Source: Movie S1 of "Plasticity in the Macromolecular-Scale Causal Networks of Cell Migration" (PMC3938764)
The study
The authors film randomly migrating H1299 human non-small cell lung carcinoma cells on fibronectin-coated glass, measure many features of each cell's shape, adhesions, F-actin and speed, and test statistically how these features relate over time, in control cells and in cells with altered Rho or ROCK signalling.

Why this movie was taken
It is the control (DMSO) condition and shows the image-analysis steps. Three panels show the same field. Left: raw confocal images, EGFP-Paxillin (green, marks cell-matrix adhesion complexes, CMACs) and RubyRed-LifeAct (red, marks F-actin). Centre: EGFP-Paxillin channel with the detected cell boundary (dark blue outline) and detected CMACs (red outlines). Right: CMAC tracks, colour-coded for time, 10 time points at most. Cells touching the image border were excluded from analysis. One frame every 5 min; the printed clock runs from 0 to 405 min (the caption says 8 h of imaging). Scale bars, in the first frame, 50 µm.

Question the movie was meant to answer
How do the position and shape of a control cell change over several hours, and where are its adhesions and how do they behave over time?

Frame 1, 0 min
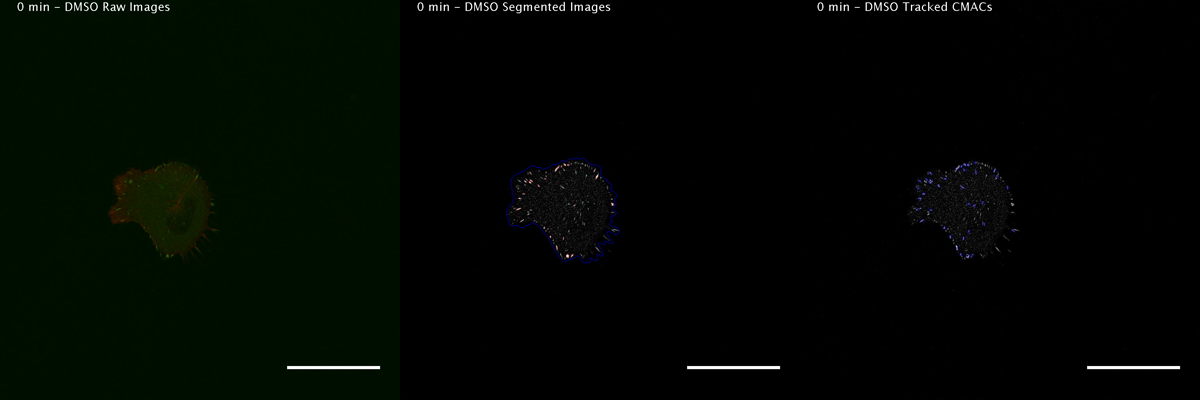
The system is a single H1299 lung carcinoma cell crawling on fibronectin without any imposed cue. In migrating cells generally, actin polymerisation pushes the edge outward, and integrins bind fibronectin and recruit paxillin into adhesions (CMACs). These either turn over quickly or mature as actomyosin pulls on them. Rho, acting partly through ROCK, promotes that contractility, which strengthens adhesions and helps retract the rear. This DMSO cell supplies the baseline for asking how shape, adhesions, F-actin and speed vary together when that signalling is altered.

The cell is already well spread, about 55 µm across, and asymmetric. A lobe extends from one side, where LifeAct is strongest, while the nucleus, a paxillin-poor oval, sits toward the opposite side. That arrangement suggests a protrusive front at the lobe, but one frame cannot show direction. The margin on the nuclear side is drawn into fine spikes, some bearing elongated, radially aligned paxillin adhesions; these are probably retraction fibres, though filopodia are possible. The brightest CMACs lie mostly just inside the cell edge and within the lobe, with smaller, fainter ones beneath the body, so the strongest paxillin assembly is peripheral. Adhesion lifetimes cannot be read yet, since tracking is only beginning.

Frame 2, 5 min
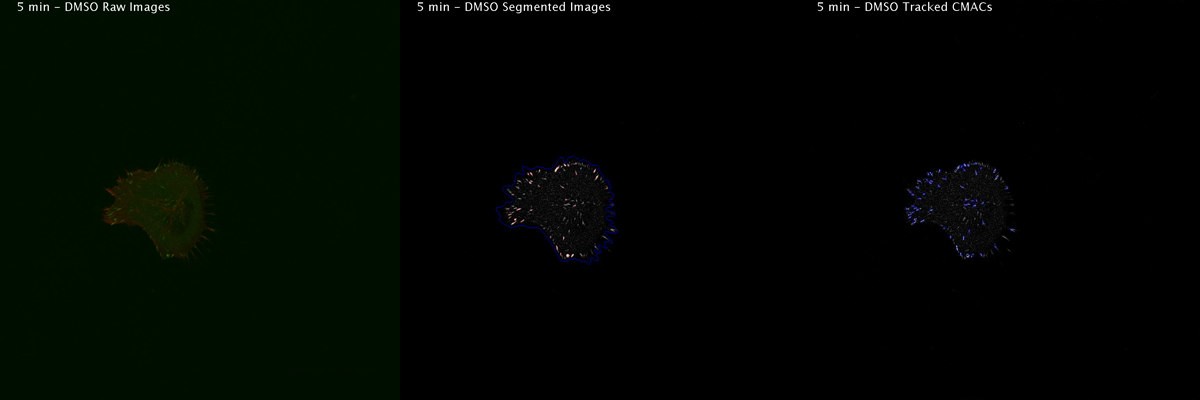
The cell is extending one corner of its lobe and anchoring the new ground while the lobe's other corner gives way. The advancing corner gains about 3 µm in 5 min, and LifeAct remains strong there, as expected if actin polymerisation is driving the edge outward. The other corner, where LifeAct was brightest a frame earlier, loses its ruffle and is left with narrow LifeAct-rich fingers. So strong F-actin alone does not keep a protrusion, and the lobe holds competing sites rather than one front.

Paxillin separates the two. The losing ruffle extended well beyond its nearest CMACs. The advancing corner now carries several brighter, elongated CMACs close to its edge, many pointing roughly along the direction of extension. Some are probably newly formed and others are small adhesions that grew; at one frame per 5 min the two cannot be separated. Their elongation suggests that actomyosin is already pulling on them, although tension is not measured here.

The nuclear side draws in by only 1 to 2 µm and keeps its spikes and radial adhesions. The area gained and lost is nearly equal, so the cell has shifted by about 1 µm rather than spread. Many CMACs along the other margins stay in place, so they last at least 5 min.

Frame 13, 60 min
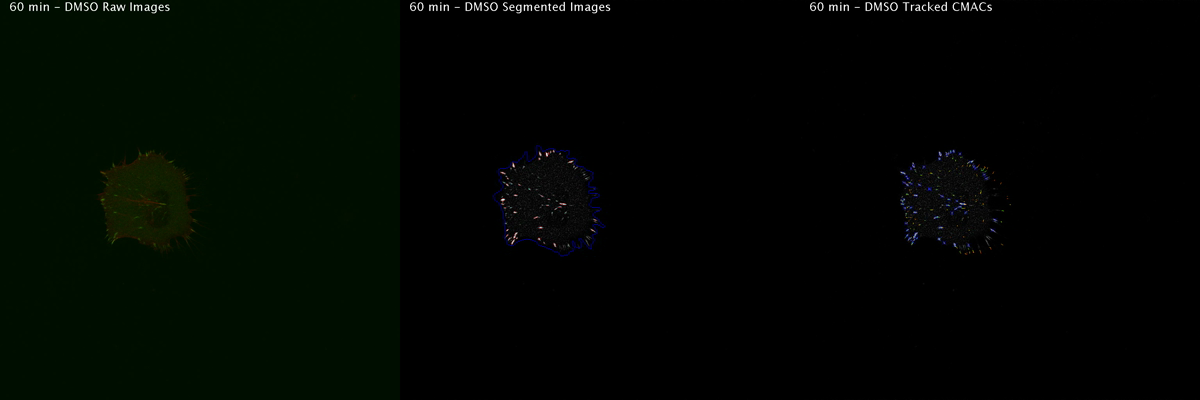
The cell broadens its front while its nuclear side pulls in, so it already moves steadily toward the lobe. The lobe's tip holds nearly the same position, while its flank pushes into the neighbouring concavity, mostly from about 25 to 40 min, then draws back slightly. From about 30 min another margin also bulges outward, by 5 to 8 µm. Protrusion is thus spread over several shifting sites.

Adhesions follow the moving edge and also appear inside it. On the newly protruding margin, the row of CMACs marking the old border fades and bright radial ones appear farther out, consistent with paxillin disassembly behind and reassembly ahead. Beneath the body, central CMACs multiply, peaking around 25 to 35 min. From about 40 min LifeAct gathers into a thick bundle running from the lobe toward the nucleus, with CMACs along it and at its nuclear end. It is probably a ventral stress fibre pulling on these adhesions, although tension is not measured.

The nuclear side withdraws by about 8 µm, leaving paxillin-bearing spikes, which favours retraction fibres. With the tip held and the rear drawn in, the cell becomes more compact, and its centre shifts about 9 µm toward the lobe side, roughly 10 µm per hour.

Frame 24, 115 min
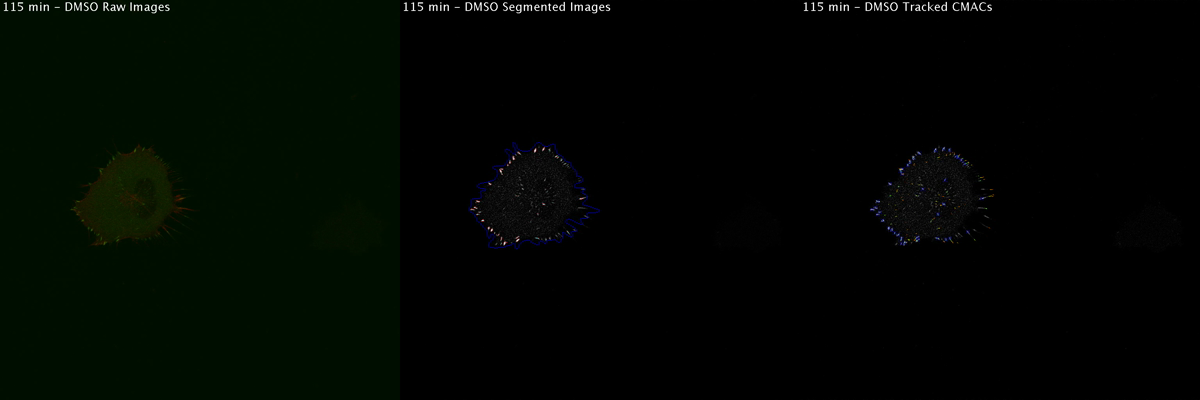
The cell keeps its direction and now moves its front as well as its rear: the margin between the two anchored corners on its lobe side becomes the leading edge. That edge stays nearly still until 70 min, then advances about 12 µm, mostly between 70 and 110 min, narrowing from a broad bulge to a pointed tip that then stalls. The cell centre shifts about 9 µm on nearly the same heading as before, so a different part of the same side has taken over.

Paxillin follows in order. Around 90 to 95 min the new ground carries small, faint CMACs; by 105 to 115 min bright, elongated ones cluster at the tip. That fits nascent adhesions maturing, probably under actomyosin pull. Meanwhile the central CMACs fade from about ten to one or two, and the LifeAct bundle that ran toward the nucleus shrinks to a small star beside it. Losing both together fits a stress fibre being dismantled with its anchors, though a slight focus change could contribute. Adhesion becomes more peripheral.

The rear cell body withdraws about 4 µm and the nucleus moves forward, leaving LifeAct-positive spikes that carry paxillin. This strengthens the retraction-fibre reading; contractility is the likely cause but is not measured.

A dim second cell, only a small patch until 75 min, spreads into view as a disc by 80 min about 60 µm behind, without contact.

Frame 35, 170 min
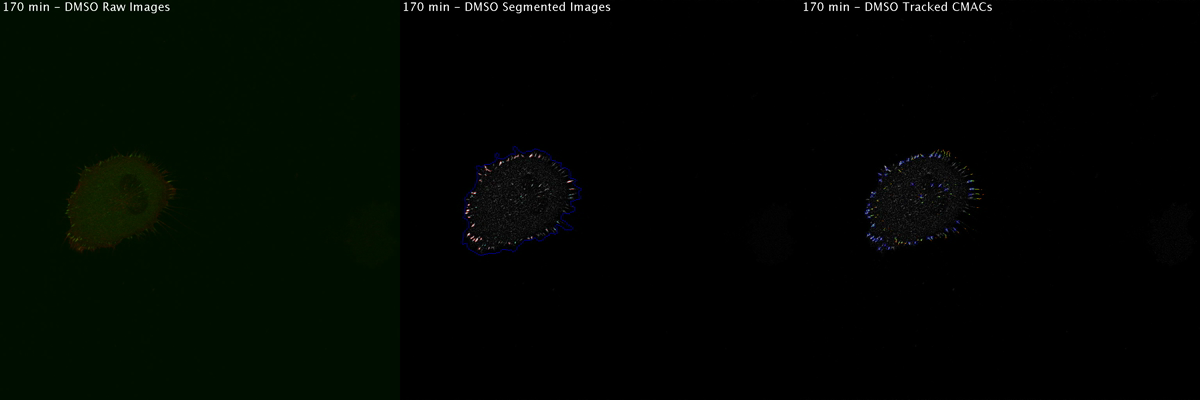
The cell widens its front again rather than lengthening the pointed tip. The tip stays within a few micrometres of where it stalled, and until about 140 min the concavity beside it persists between two anchored corners. The flank on the tip's other side then bulges outward by 150 min, and the concavity fills between 150 and 160 min. By 170 min the tip has merged into a broad edge, with a new corner extending beyond it.

Bright, elongated CMACs line this broad edge and cluster densely at the new corner, while few remain beneath the body. Probably the anchored corners held their ground while actin polymerisation advanced the margin between them, a repeat of the earlier stall-and-switch behaviour.

The rear body follows gradually, by about 5 µm, and the nucleus moves forward too. The longest rear spikes do not let go: they lengthen from about 10 to 14 µm as thin F-actin threads, because the body withdraws while their outer ends stay nearly fixed. That is how retraction fibres behave, and it argues against filopodia. The angular cell is now a smoother oval.

The second cell draws in a process, becomes more compact and shifts farther away, without contact.

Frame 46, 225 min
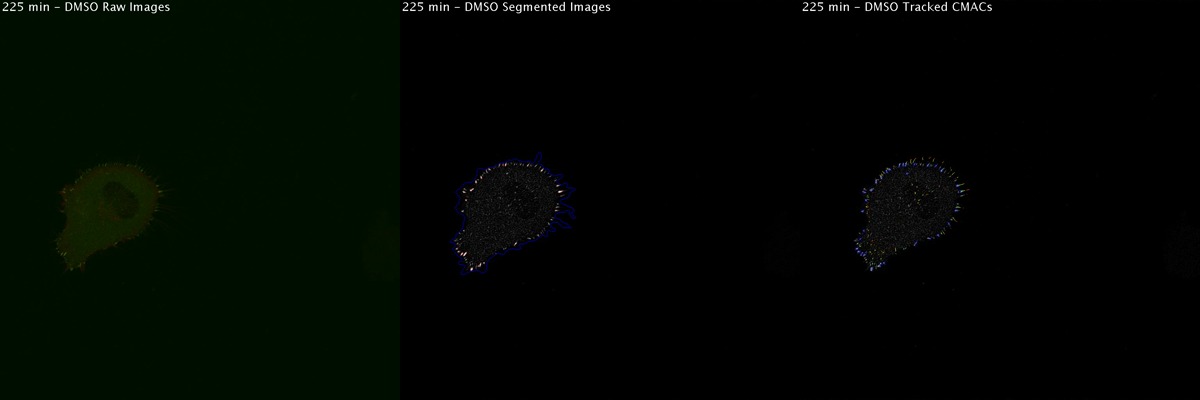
The cell turns rather than reversing its polarity: it changes from an oval into a pear shape by concentrating protrusion at the corner that held the dense adhesion cluster, and its path bends by about 25° toward that corner. The corner barely moves until 195 min, then shoots out a pointed extension by 200 min. This extension broadens into a blunt lobe by 215 min, about 10 µm beyond the old edge, while the flank beside it becomes concave.

Paxillin shows the handover: at 200 to 205 min the old corner's bright CMACs still form a row across the lobe's base, with other CMACs, brightening, ahead of them in the tip. By 215 min the base row has largely gone and bright CMACs line the new margin. New ground is thus anchored before the old anchorage is dismantled, probably sparing the protrusion from collapse.

The nucleus and rear follow more gradually, the rear edge advancing about 6 µm. The longest spikes are lost by about 180 min, as if released, and others have lengthened to about 12 µm by 225 min, presumably retraction fibres still attached. The few CMACs near the nucleus also fade after 205 min.

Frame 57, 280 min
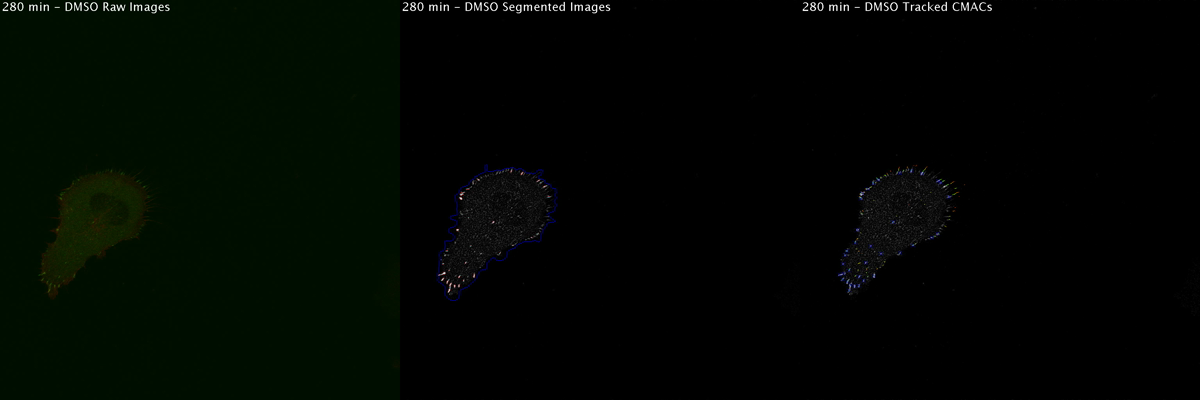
The cell is now persisting in one direction: after a pause, it extends the same lobe again instead of switching to another margin, so a stall does not always lead to a new front. The tip creeps forward only a few micrometres until 250 min, then gains roughly 12 µm by 280 min, most of it by 270 min, and the cell becomes more elongated.

During the pause, paxillin strengthens at the tip: CMACs on the lobe's side dim while a bright row forms across its blunt end. By 260 min the edge has moved beyond that row, and by 280 min bright, elongated CMACs stand farther forward. Probably this row gave actin polymerisation something to push against, though that order alone cannot prove it.

The rear withdraws about 5 µm, mostly after 250 min. Its long spikes thin, and those still bright are shorter by 260 to 280 min, consistent with retraction fibres being released. The nucleus shifts modestly toward the lobe. Bright CMACs persist at the shoulder beside the lobe throughout, suggesting a lasting anchorage site, although individual adhesions there may have been replaced.

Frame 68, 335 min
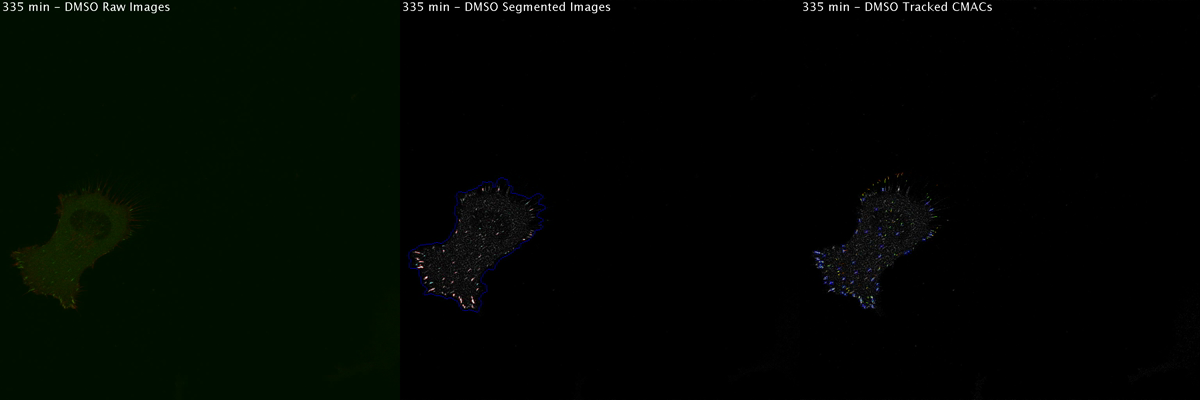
The cell is converting its single lobe into a broad, fan-shaped front, so it keeps its overall direction while widening its foothold, and it speeds up from about 10 to 15 µm per hour. The tip slows after an early gain. Between 305 and 310 min a new corner projects sideways from the lobe's flank, by about 7 µm, leaving a notch that has largely filled by 320 to 325 min. This again resembles the earlier advance of an edge between two anchored corners.

Elongated CMACs occupy the new corner by 310 min, then line the whole fan, with many smaller ones behind them. Probably nascent adhesions are maturing under actomyosin pull. From about 320 min CMACs also multiply beneath the front half of the cell, between the fan and the nucleus, while those under the nucleus itself stay few and small. So adhesion is less strictly peripheral, and the added anchorage lies where the cell is newly spread.

The rear body follows by about 9 µm, nearly twice its previous advance, and the nucleus comes with it, stretching many paxillin-bearing spikes out behind. These fit retraction fibres still attached; the detected boundary includes some, understating body retraction. CMACs at the shoulder dim, so that anchorage site was not permanent.

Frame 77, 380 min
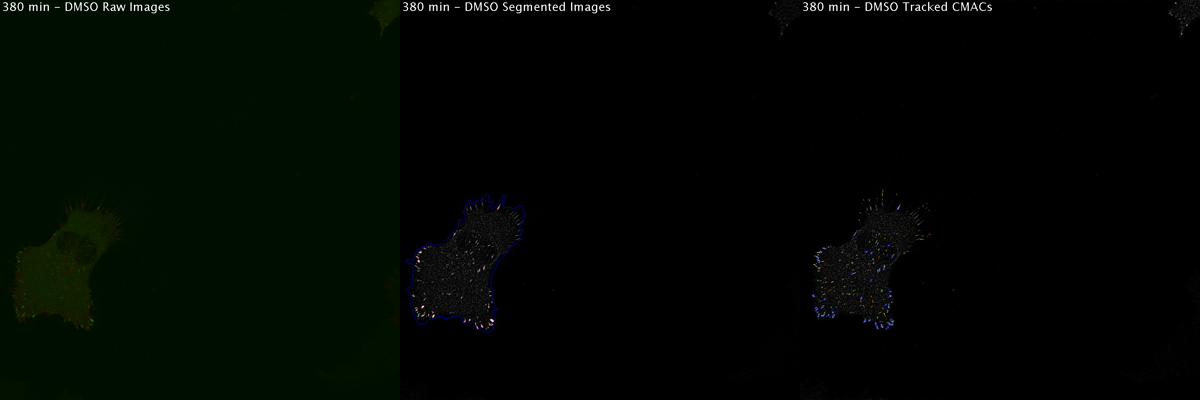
The cell bends its path a little further, by about 15°, reaches its fastest pace so far, about 20 µm per hour, and remakes its front in two steps: it first anchors separate corners, then advances the margin between them. One corner shoots out within 5 min and slows after about 355 min, while a second corner is established beside it. The edge between them is concave through 365 min but nearly straight by 380 min, the clearest example yet of this bridging behaviour.

Elongated CMACs cluster at both corners, while those beneath the front body, most numerous near 365 min, largely fade by 380 min. Paxillin is again mainly peripheral, so the earlier spread of adhesions inward was transient.

The nucleus moves forward into the cell's waist and the rear body narrows, withdrawing about 12 µm, almost as far as the front advances. Paxillin-bearing spikes lengthen because the body withdraws while their tips stay nearly fixed, strongly supporting retraction fibres. Probably actomyosin contraction pulls the rear in faster than its adhesions release.

Other cells enter, one far behind and another about 30 µm ahead, both without contact, so touch is unlikely to be steering this one.

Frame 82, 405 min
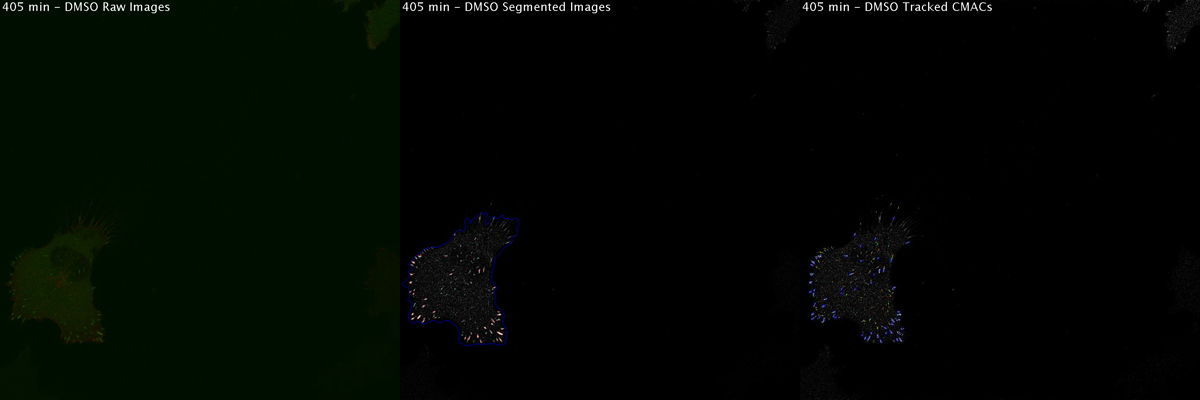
The cell starts another protrusion cycle from one of its two front corners and turns a little further toward it. That corner barely advances until 390 min, pushes out a narrow lobe by 395 min, and widens it into a blunt front by 405 min. The margin between the corners becomes stepped again, so the bridging was temporary.

Elongated CMACs fill the new lobe by 400 min, while the corner's older, brightest adhesions persist through 395 min and then fade. This repeats the anchor-then-dismantle handover seen earlier. Along the adjoining flank, a more continuous row of CMACs forms as that edge bulges slightly.

The nucleus moves out of the waist into the broad front body and the rear tapers. The rear body draws in by 7 to 10 µm in 25 min, at least keeping pace with the front, so the cell shortens. Many thin spikes stay in place and grow longer behind it. Thus these retraction fibres no longer hold the body back; they are left behind as it moves, still attached.

The faint neighbour ahead closes from about 30 to 11 µm, without visible contact, beside the front corner that is not protruding; whether it matters cannot be told. Overall, this control cell travels by intermittent protrusion, with transient, mostly peripheral adhesions.

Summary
This H1299 cell crawls by extending an edge, presumably by actin polymerisation, anchoring it with paxillin-containing adhesions, dismantling older ones and drawing in its rear. At 0 min it was about 55 µm across with one lobe. By 60 min it had broadened and become compact, its rear drawn in and a LifeAct bundle running toward the nucleus. A margin between anchored corners on the same side then advanced, mainly from 70 to 110 min, and widened, leaving an oval by 170 min. A corner shot out at 195–200 min and made the cell pear-shaped by 225 min. The lobe lengthened to 280 min, fanned out by 335 min, split into two bridged corners by 380 min and sent out a further lobe by 405 min. The cell never reversed; its path curved gradually through about 90°. Net travel was about 69 µm along a path of about 90 µm, at 8–11 µm/h until 280 min and 15–20 µm/h afterwards. The rear trailed paxillin-bearing retraction fibres, but late on it drew in as fast as the front advanced. Actomyosin and Rho activity, the probable regulators, were not measured.

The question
Position and shape are answered clearly for this one cell: it moved about 10 µm/h net, passing from lobed (0 min) to compact (60 min), pear-shaped (225 min), waisted and fan-fronted (335 min), then broad-fronted with a tapered rear (405 min). Adhesions are answered partly. The brightest CMACs were mostly peripheral, elongated and concentrated at protruding corners, with central ones conspicuous from about 20 to 70 min and again, more weakly and toward the front, from 320 to 370 min. They assembled in new ground and faded behind it, best seen at 90–115, 200–215 and 395–405 min. Exact lifetimes cannot be judged by eye: 5 min sampling misses fast turnover, and tracks show at most 10 time points. One cell cannot represent the control population: in the companion movies, the single ROCK-inhibited cell moved only about 45 µm net in 8 h, although its caption stresses increased mobility.

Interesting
1. Corners anchored first, and the margin between them advanced later (140–160, 310–325, 350–380 min). Adhesions may hold sites from which the edge is bridged. At 0–5 min, conversely, a LifeAct-rich ruffle reaching well beyond its CMACs collapsed. The sequence is fairly certain, the causation is not. Test: micropatterned fibronectin spots with faster LifeAct imaging, or laser ablation of one corner.

2. Old adhesions persisted until new ones brightened ahead (200–215, 395–405 min). This handover could prevent collapse of the protrusion. Moderately confident. Test: image every 10–20 s, and slow disassembly by inhibiting FAK, asking whether advance stalls.

3. CMACs beneath the body came and went: many at 20–70 min, almost none at 220–275 min, more again around 365 min. The first wave faded along with the LifeAct bundle beside it, so the cell may alternate between stress-fibre-linked and peripheral anchorage, perhaps as contractility varies. Low confidence, since a small confocal focus shift could mimic this. Test: TIRF imaging with traction force microscopy and a RhoA activity sensor, checking whether central CMACs track force.

